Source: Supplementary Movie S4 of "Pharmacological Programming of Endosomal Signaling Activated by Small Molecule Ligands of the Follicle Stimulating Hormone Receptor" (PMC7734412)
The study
The authors compare the natural hormone FSH with small synthetic ligands of the human follicle-stimulating hormone receptor (FSHR), a G protein-coupled receptor, in HEK 293 cells, and test how each affects receptor trafficking and cAMP signalling.

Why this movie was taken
It is one of a set of live recordings, one per treatment, used to look at receptor delivery to the plasma membrane. Cells express FSHR tagged at its extracellular end with SEP, a pH-sensitive GFP (dim in acidic vesicles, bright at neutral pH outside the cell). This one is most likely after about 5 min with the thiazolidinone T1 (10 µM). Single greyscale panel, total internal reflection fluorescence (TIRF) microscopy, showing only the membrane near the coverslip. Acquired at 10 frames per second for 1 min at 37°C; the file has 600 frames. Clock printed top left (0 to 59 s). No scale bar.

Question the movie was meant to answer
With this ligand present, are discrete receptor insertion events seen at the cell surface, and if so how often, where and how bright?

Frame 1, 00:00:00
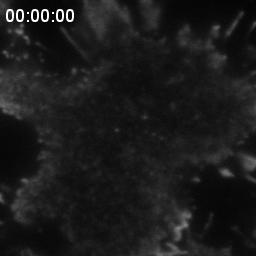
This HEK 293 cell carries human FSHR in the membrane pressed against the coverslip, and the SEP tag on the receptor's outer end reports mainly receptor facing neutral medium. FSHR couples to Gs and raises cAMP. In other work, activated receptor is internalised through clathrin-coated pits, largely into small, very early endosomes, and much of it recycles. Receptor in acidic carriers stays dim until a vesicle fuses, when SEP meets neutral pH and should flash abruptly, then fade as receptors spread through the membrane. The experiment asks whether a ligand, probably T1 after about 5 min, leaves such insertions occurring, and how often, where and how brightly.

At the start, the cell already has a surface pool: dim, fairly even SEP-FSHR fills the broad central footprint and outlines the lobed margin. Stronger signal at the edges, including the crooked fold at the lower-right margin, probably reflects closer contact or doubled membrane rather than local delivery. Thin straight processes in the cell-free gaps, likely filopodia or retraction fibres, also carry receptor. Two small puncta stand out in the central footprint; they could be fresh insertions, clustered receptors or receptor in coated pits. Only their onset and decay can distinguish these, so no insertion can yet be counted.

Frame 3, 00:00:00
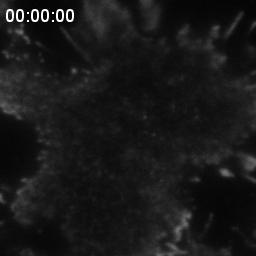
The surface receptor signal already dims, losing about a tenth across the central footprint in 0.2 s, and no new insertion is seen. Dimming this fast and this uniform is better explained by bleaching than by receptor internalisation, which would normally take minutes.

The two puncta in the central footprint now behave differently. The one nearer the cell's left side has sunk into the surrounding SEP-FSHR signal almost at once, while its neighbour weakens but stays in place. Such rapid loss would fit the tail of an insertion, with receptors diffusing away from the fusion site, but its onset was missed and no spreading halo is resolved. A carrier leaving the evanescent field or a noise fluctuation is equally possible, so it remains uncounted. The persistent spot more probably marks clustered receptor, perhaps in a coated pit.

A punctum on the upper-left margin looks rounder and slightly clearer, but it was already present, so it is not a new arrival. The lobes and thin processes keep their shape.

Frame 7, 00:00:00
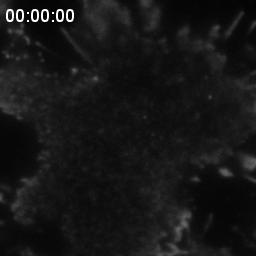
Receptor delivery now has its first good candidate. An SEP-FSHR punctum appears abruptly just inside the upper-left margin, beside the older margin spot, where only weak, patchy signal lay a moment before. This sudden onset fits an acidic carrier opening to the medium, which would unquench SEP and expose receptor at the surface. Its decay has not been seen, so fusion remains provisional: a neutral vesicle entering the evanescent field, or a ruffle touching down at this active edge, could look similar.

A second, smaller and dimmer spot has come up in the right-hand part of the footprint and holds its position for a few tenths of a second. It could be a small insertion whose receptors are slow to disperse, or a docked vesicle or receptor cluster. In the central footprint, one of the two faint puncta has faded while the other flickers in place, which fits clustered receptor better than a new delivery. The surrounding surface signal keeps falling, by about another tenth in 0.4 s and fairly evenly, which again fits bleaching.

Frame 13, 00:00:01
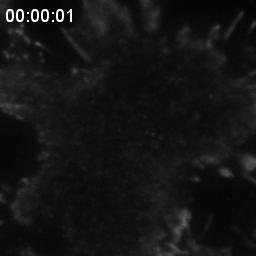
The first delivery candidate now has a decay to go with its abrupt onset. The SEP-FSHR spot just inside the upper-left margin loses its sharp centre almost at once, leaving a weak, broader patch that melts into the surrounding membrane within a few tenths of a second. Receptors diffusing away from a fusion site could do this, so a brief insertion is now more plausible. It is not proven, because patchy signal already lay there and keeps changing shape, as a ruffle lifting off the glass would.

The smaller spot on the right behaves differently: it stays in place, weakens gradually and is nearly gone after most of a second. That would suit a slower-dispersing insertion, but also a receptor cluster or a vesicle drifting inward. The central punctum disappears too, and the faint dots nearby do not rise clearly above flicker. The older margin spot persists, more like a membrane fold or stable cluster than a delivery. The broader surface pool shows no visible net gain.

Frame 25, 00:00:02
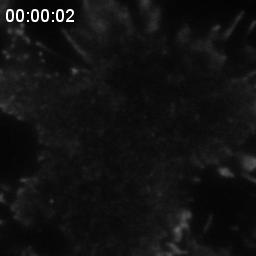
Receptor delivery now looks like a repeated process, with several brief SEP-FSHR spots appearing at separate places in the footprint. The best candidate arises in smooth membrane inside the concave left edge: it is absent in one frame, a compact spot 0.1 s later, wider 0.1 s after that, and only a faint patch within another 0.1 s. That sequence fits an acidic carrier fusing, SEP brightening at neutral pH, and receptors diffusing away. A ruffle is less likely this far from the edge, and a vesicle briefly entering the evanescent field would not readily widen.

A spot farther down the left side of the footprint lingers for about half a second before vanishing, so its receptors may disperse more slowly. A weak patch in the upper central membrane flares and blurs. A sharp punctum has just appeared in the lower-left lobe, but its decay is still unseen. The older margin spot persists, again like a fold or stable cluster. The footprint as a whole keeps dimming, as bleaching would make it, so these small events add no visible net receptor to the surface pool.

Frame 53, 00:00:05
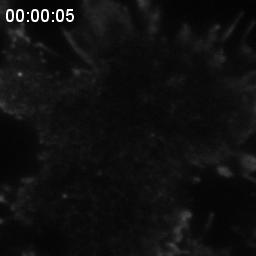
Receptor delivery now gives its strongest evidence so far: two SEP-FSHR bursts, one in the upper right-central membrane and one near the cell middle, erupt within 0.1 s of each other. Each starts as an intense, compact punctum where the footprint was smooth, and by 0.2 s later has roughly a third of its peak brightness but is nearly twice as wide. The upper one lingers as a weak patch for over a second. Flash followed at once by widening fits acidic carriers fusing and receptors diffusing away, far from ruffling edges.

The same sequence repeats on a smaller scale. The lower-left lobe punctum spreads into a diffuse patch within 0.2 s. Right-central membrane and the right-hand concave margin then each produce a compact flash that widens. A punctum in the upper-left lobe holds for about 0.4 s, then broadens, perhaps a carrier that docked before it opened fully.

A different behaviour appears elsewhere in that lobe, where a sharp punctum flickers and then stays put for over 2 s without spreading, more like a docked vesicle or coated-pit cluster. In cultured neurons some SEP-tagged receptors are also held at their insertion site (PMC4217495). A newer lower-left punctum is undecided. The footprint dims further, so any added receptor is masked.

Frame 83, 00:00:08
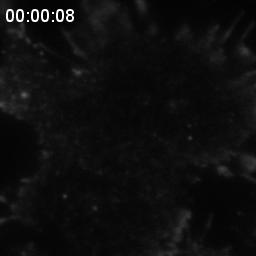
Receptor delivery speeds up visibly, with about a dozen SEP-FSHR flashes that widen as they fade in 3 s, five of them in the upper-left lobe. There, two bursts arise side by side near the concave margin 0.2 s apart and merge into faint, wide patches within half a second. About 1.5 s later the brightest burst so far erupts near the same margin and spreads over the next few tenths of a second. This strongly fits carriers fusing, SEP unquenching at neutral pH, and receptors spreading laterally; its brightness probably reflects a larger cargo. Another lobe burst has just appeared, its decay unseen. The run could mark a delivery hotspot.

Delivery is not confined to the lobe. A flash inside the left side of the footprint and others in lower membrane spread in the same way. One lower spot stays sharp for about 0.4 s before it widens, as a docked carrier might. A flare beside the lower-left punctum also spreads, so it was probably a separate insertion.

The lobe's earlier persistent punctum dims in place and vanishes without a halo, leaving slow release and coated-pit departure both possible. The lower-left punctum has lasted over 3 s, so a stable cluster or pit is more likely. The surface pool shows no net gain.

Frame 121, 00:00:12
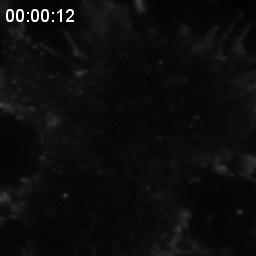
Receptor delivery shifts toward the upper-central and left-margin membrane. At 9.0 s two SEP-FSHR bursts flash together, one in upper-central membrane and one nearer the cell middle, and both spread into wide, weak patches within half a second. About a second later a second, dimmer flash, with roughly a third of the first one's peak, erupts close beside the upper-central site and spreads too. This fits fusion followed by lateral diffusion, far from any ruffling edge. The nearness could mean a local delivery zone, one carrier releasing receptor in two steps, or coincidence; the two sites are slightly separated, which disfavours a single opening.

Just inside the concave left margin, two further bursts arise about a second apart. The later and brighter one is now the broad patch still fading there. The upper-left lobe's newest spot also widens into a diffuse halo within half a second, as an insertion should, and only weak flashes follow it in the lobe.

A small punctum left of the centre holds for about 2 s before fading. The lower-left punctum, now about 7 s old, is more convincingly a stable cluster or pit. A small upper-central punctum is new, its decay unseen. The surface pool shows no clear gain.

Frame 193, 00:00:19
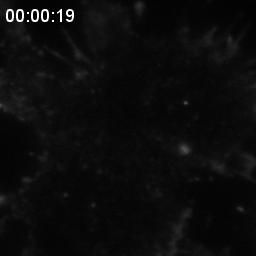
Receptor delivery goes on all over the footprint, at roughly three SEP-FSHR flashes per second that widen as they fade. Clear examples arise at the upper-left lobe's concave margin, in upper-central membrane at about 15 and 17 s, beside the lower-left punctum at 15 and 16 s, and, more brightly, higher in the upper-left lobe at 18 s. Each appears within 0.1 to 0.2 s and spreads within about half a second, so onset, unquenching and lateral diffusion are all resolved. The left-margin patch and the small upper-central punctum have also vanished.

A second kind of event behaves differently. A sharp punctum in right-central membrane rises over about half a second and then holds for about 4 s without spreading. In cultured neurons some SEP-tagged receptors are held at their insertion site in this way (PMC4217495), but a docked vesicle or coated-pit cluster is equally plausible. The lower-left punctum, now about 14 s old, dims in place, consistent with bleaching, slow departure or dispersal.

A large burst has just erupted above the right-hand concave margin. It began 0.2 s earlier as a compact point and brightened and broadened at once, probably a bigger cargo fusing. The surface pool shows no net gain.

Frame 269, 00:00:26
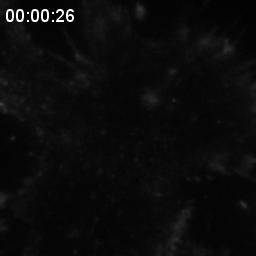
Receptor delivery continues at about two SEP-FSHR flashes per second, and ends the interval with the largest burst so far. At 25.7 s a point appears in upper-central membrane; 0.1 s later it is intense, and it then swells into a wide, haloed patch that is still fading now. Signal summed around the site holds up while its centre dims, which fits receptors diffusing away rather than leaving the evanescent field. A weaker flash and patch came and went close by about 5 s earlier, so repeated fusion in one small zone is a tentative reading.

The large spot above the right-hand concave margin widened into a faint patch within about half a second, as a fused carrier should. Other compact flashes spread in right-central and lower-right membrane.

The right-central punctum, now over 10 s old, hardly moves until about 21 s, then glides toward the cell middle over some 5 s, covering three to four times its own width and dimming, before it stops. That weakens the fixed-pit or slow-insertion reading. It is more probably a receptor-bearing vesicle moving beneath the membrane, not yet acidic enough to quench SEP, or a mobile surface cluster. A dimmer punctum nearby stays put for about 6 s. A rounder spot above the burst site brightens from a faint dot. The lower-left puncta have vanished, and the surface pool shows no net gain.

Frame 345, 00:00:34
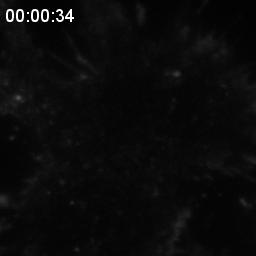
Receptor delivery continues as scattered flashes across the footprint, about 20 in under 8 s. At 30 s a bright SEP-FSHR burst spreads at the upper-left margin where thin processes join the cell, so fusion also occurs near this edge. Others spread in upper-central membrane beside the earlier burst site, in the upper-left lobe and in several lower-left places.

A slow-dispersing candidate stands apart. A sharp lower-left punctum appears within about 0.1 s, brightest when first seen, then halves in about 2 s and is almost gone after 3 to 4 s, never widening. The sudden peak fits fusion with receptor retained at the site; a neutral vesicle near the glass, bleaching in place, remains possible. A punctum in upper-right membrane is gone within about 0.3 s without spreading, more like a vesicle visit.

The upper-left lobe shows both stages in one object. A sharp punctum appears, holds for about a second, and in the last 0.2 s has begun to broaden into a halo, as if a docked or partly open carrier were now releasing its receptors.

The rounder spot above the upper-central site became a dim pair before one member brightened, perhaps fusion beside a stable cluster. The right-central punctum that glided earlier now sits still and nearly fades. The surface pool shows no net gain.

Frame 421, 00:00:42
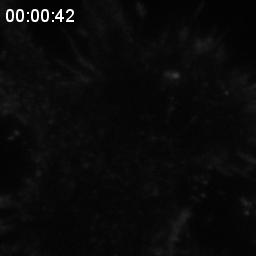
Receptor delivery continues, now mainly in the lower-left membrane, where four SEP-FSHR bursts flash and spread. The brightest begins about a second into the interval as a compact point, swells into a broad, haloed spot within half a second and is gone about a second later, fitting fusion and lateral dispersal. Some 5 s after it, a dimmer flash spreads at almost exactly the same place. This modestly supports local reuse. Between these, delivery nearly pauses: from about 37.5 to 40.5 s no clear spreading burst is seen.

The upper-left lobe's haloed spot completes its sequence, widening into a diffuse patch and melting into the surface signal within about half a second. Release of receptor from a carrier that had already been visible for a second fits this best.

Two other sharp puncta, near the cell middle and in lower-central membrane, each last 1 to 1.5 s without spreading. They are more probably vesicles visiting the evanescent field or short-lived clusters than insertions.

The upper-central pair dims and rebrightens in place, so its earlier brightening now looks more like a fluctuating cluster or fold than fusion. A small right-side punctum holds for about 6 s, probably a cluster or pit. The surface pool shows no net gain.

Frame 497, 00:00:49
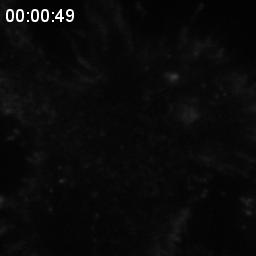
Receptor delivery gives two of its largest bursts, with flash and spread both plain. A SEP-FSHR punctum appears between the cell middle and the upper-central pair at about 43.4 s, swells, and is a faint, much wider patch a second later. Some 5 s after its onset a larger burst arises to its right from previously dim membrane, keeps brightening for 0.2 s and then gives way to a broad, weak patch. In both, the centre dims while signal summed around the site holds or rises for several tenths of a second. A vesicle leaving the evanescent field would not do this, so fusion, SEP unquenching and lateral diffusion fit best. The second has a similar peak but about twice the total signal, probably more receptor per carrier.

Smaller bursts behave the same way. Flashes in lower-central membrane, near the cell middle, beside the upper-central pair and below the large burst each widen within 0.2 to 0.4 s, so they are likely insertions too. A faint punctum near the pair flickers for about a second without spreading and remains uncounted.

A lower-left punctum instead appears and stays for about 5 s, and the small right-side punctum also persists, dimmer, both more like clusters or pits. The surface pool still shows no net gain.

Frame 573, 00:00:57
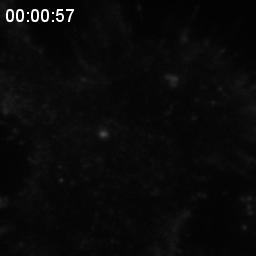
Receptor delivery continues in short runs separated by quiet. Within the first second and a half several SEP-FSHR bursts follow each other. One in the membrane below the large burst flashes, stays bright for about half a second and spreads into a broad patch; another spreads in lower-central membrane; and a sharp flash within the fading footprint of the large burst widens in turn, so fusion may have resumed in a used zone. Single flashes in lower-central membrane and the upper-left lobe follow, then about 3 s pass with almost no new burst.

Delivery then resumes on the cell's left side. Two bursts inside and below the concave left margin and one low in the lower-left membrane each spread within half a second. A bright, haloed spot has now risen left of the cell middle, where a faint dot had been visible intermittently for several seconds. Its halo fits fusion, perhaps of a docked, mostly quenched carrier, but its decay is unseen.

The lower-left punctum has lasted about 13 s, favouring a cluster or pit, and the upper-central pair only changes shape. The surface pool shows no net gain: insertions with this ligand are recurrent, scattered and variable in brightness, but this movie alone cannot show whether the ligand changes their rate.

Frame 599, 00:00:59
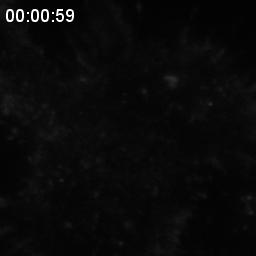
Receptor delivery ends with its clearest complete sequence. An intense, compact SEP-FSHR punctum appears inside the concave left margin, where nothing stood out 0.1 s earlier. Over the next 0.4 s it swells and dims to a haloed spot, then becomes a faint, much wider patch that melts into the surface signal by about 1.3 s. As its centre first dims, signal summed around the site still rises. Abrupt brightening followed by widening fits an acidic carrier fusing, SEP unquenching, and receptors diffusing freely, better than a vesicle leaving the evanescent field.

The haloed spot left of the cell middle now shows the same spread-and-fade decay in under a second, strengthening its fusion reading; whether its carrier was docked beforehand remains a guess. A soft flare in the upper-left lobe widens slightly and fades over about a second, and a compact flash in right-central membrane at 59.1 s spreads within 0.3 s, so both are probably insertions. A faint late spot left of the upper-central pair stays uncounted.

A small lower-central punctum lasts over a second without spreading, and the lower-left punctum dims in place after about 15 s, more like a cluster or pit. The surface pool shows no visible net gain.

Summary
FSHR cycles between the plasma membrane and internal carriers. SEP on its outer end stays dim in acidic carriers, so fusion with the surface should give a sudden flash that fades as receptors diffuse away. In this HEK 293 cell a surface receptor pool is present from the start, and flashes of exactly this kind recur throughout the minute. Each appears within 0.1 to 0.2 s as a compact spot and roughly doubles in width within 0.2 to 0.4 s. In the largest, at 26, 43, 48 and 58 s, the centre dims while signal summed around the site holds or rises, which shows spread rather than loss. Some spots stay sharp for 0.4 to 1 s before they spread, as in the upper-left lobe at 34 s, perhaps carriers that docked or opened partly first. Other puncta last several seconds without spreading, probably as clusters, coated pits or vesicles, and one glides toward the cell middle (21–26 s). The footprint loses nearly half its signal in 5 s and almost two thirds by 59 s. Other recordings in the set also dim steeply at first, so bleaching is the likeliest cause; net receptor gain or loss cannot be judged.

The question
Largely answered for this cell. Discrete insertions very probably occur with this ligand present, and they are frequent: about 90 clear flash-and-spread sequences in the minute, or about 130 with a looser threshold, against 7 and 11 when the movie is searched backwards in time. That is roughly 1.5 to 2 per second, with short lulls near 38–40 s and 52–55 s. They occur across the footprint, less often close to its margin, with groups in the upper-left lobe, upper-central and right-central membrane and the lower left. Brightness varies more than tenfold at the peak. The effect of the ligand on rate stays open: this is one cell, the ligand is uncertain, and the DMSO, FSH and B3 recordings (by file order) show brighter cells in which most flashes of this size would be lost in noise.

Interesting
First, insertion sites are grouped. About twice as many pairs lie close together as random placement in the footprint would give. Yet repeats at one place within 10 s are no commoner than when the event times are shuffled, which argues against one carrier opening repeatedly and for zones that favour delivery through the minute. Uneven cell contact with the glass could also group them. Confidence is moderate. An exocyst marker and a membrane dye, imaged together, would test it.

Second, a punctum stays nearly still for about 5 s, glides inward at 21–26 s over three to four times its own width, then stops and fades over the next 8 s. It could be a receptor-bearing vesicle that is not yet acidic, perhaps a very early endosome, or a mobile surface cluster. Confidence is low to moderate. Brief acid medium should quench a surface cluster but spare a sealed vesicle; an APPL1 marker and nocodazole would test its identity and its dependence on microtubules.

Third, an upper-central patch grows from a faint dot at about 24 s into a pair, reaches most of its brightness by 34 s and persists to 59 s, while the membrane around it hardly changes. Fresh receptor may collect there, or a fold may touch the glass. Confidence is low. Photobleaching the patch alone, with a membrane dye and a clathrin marker, would separate receptor supply, folding and pit clustering.

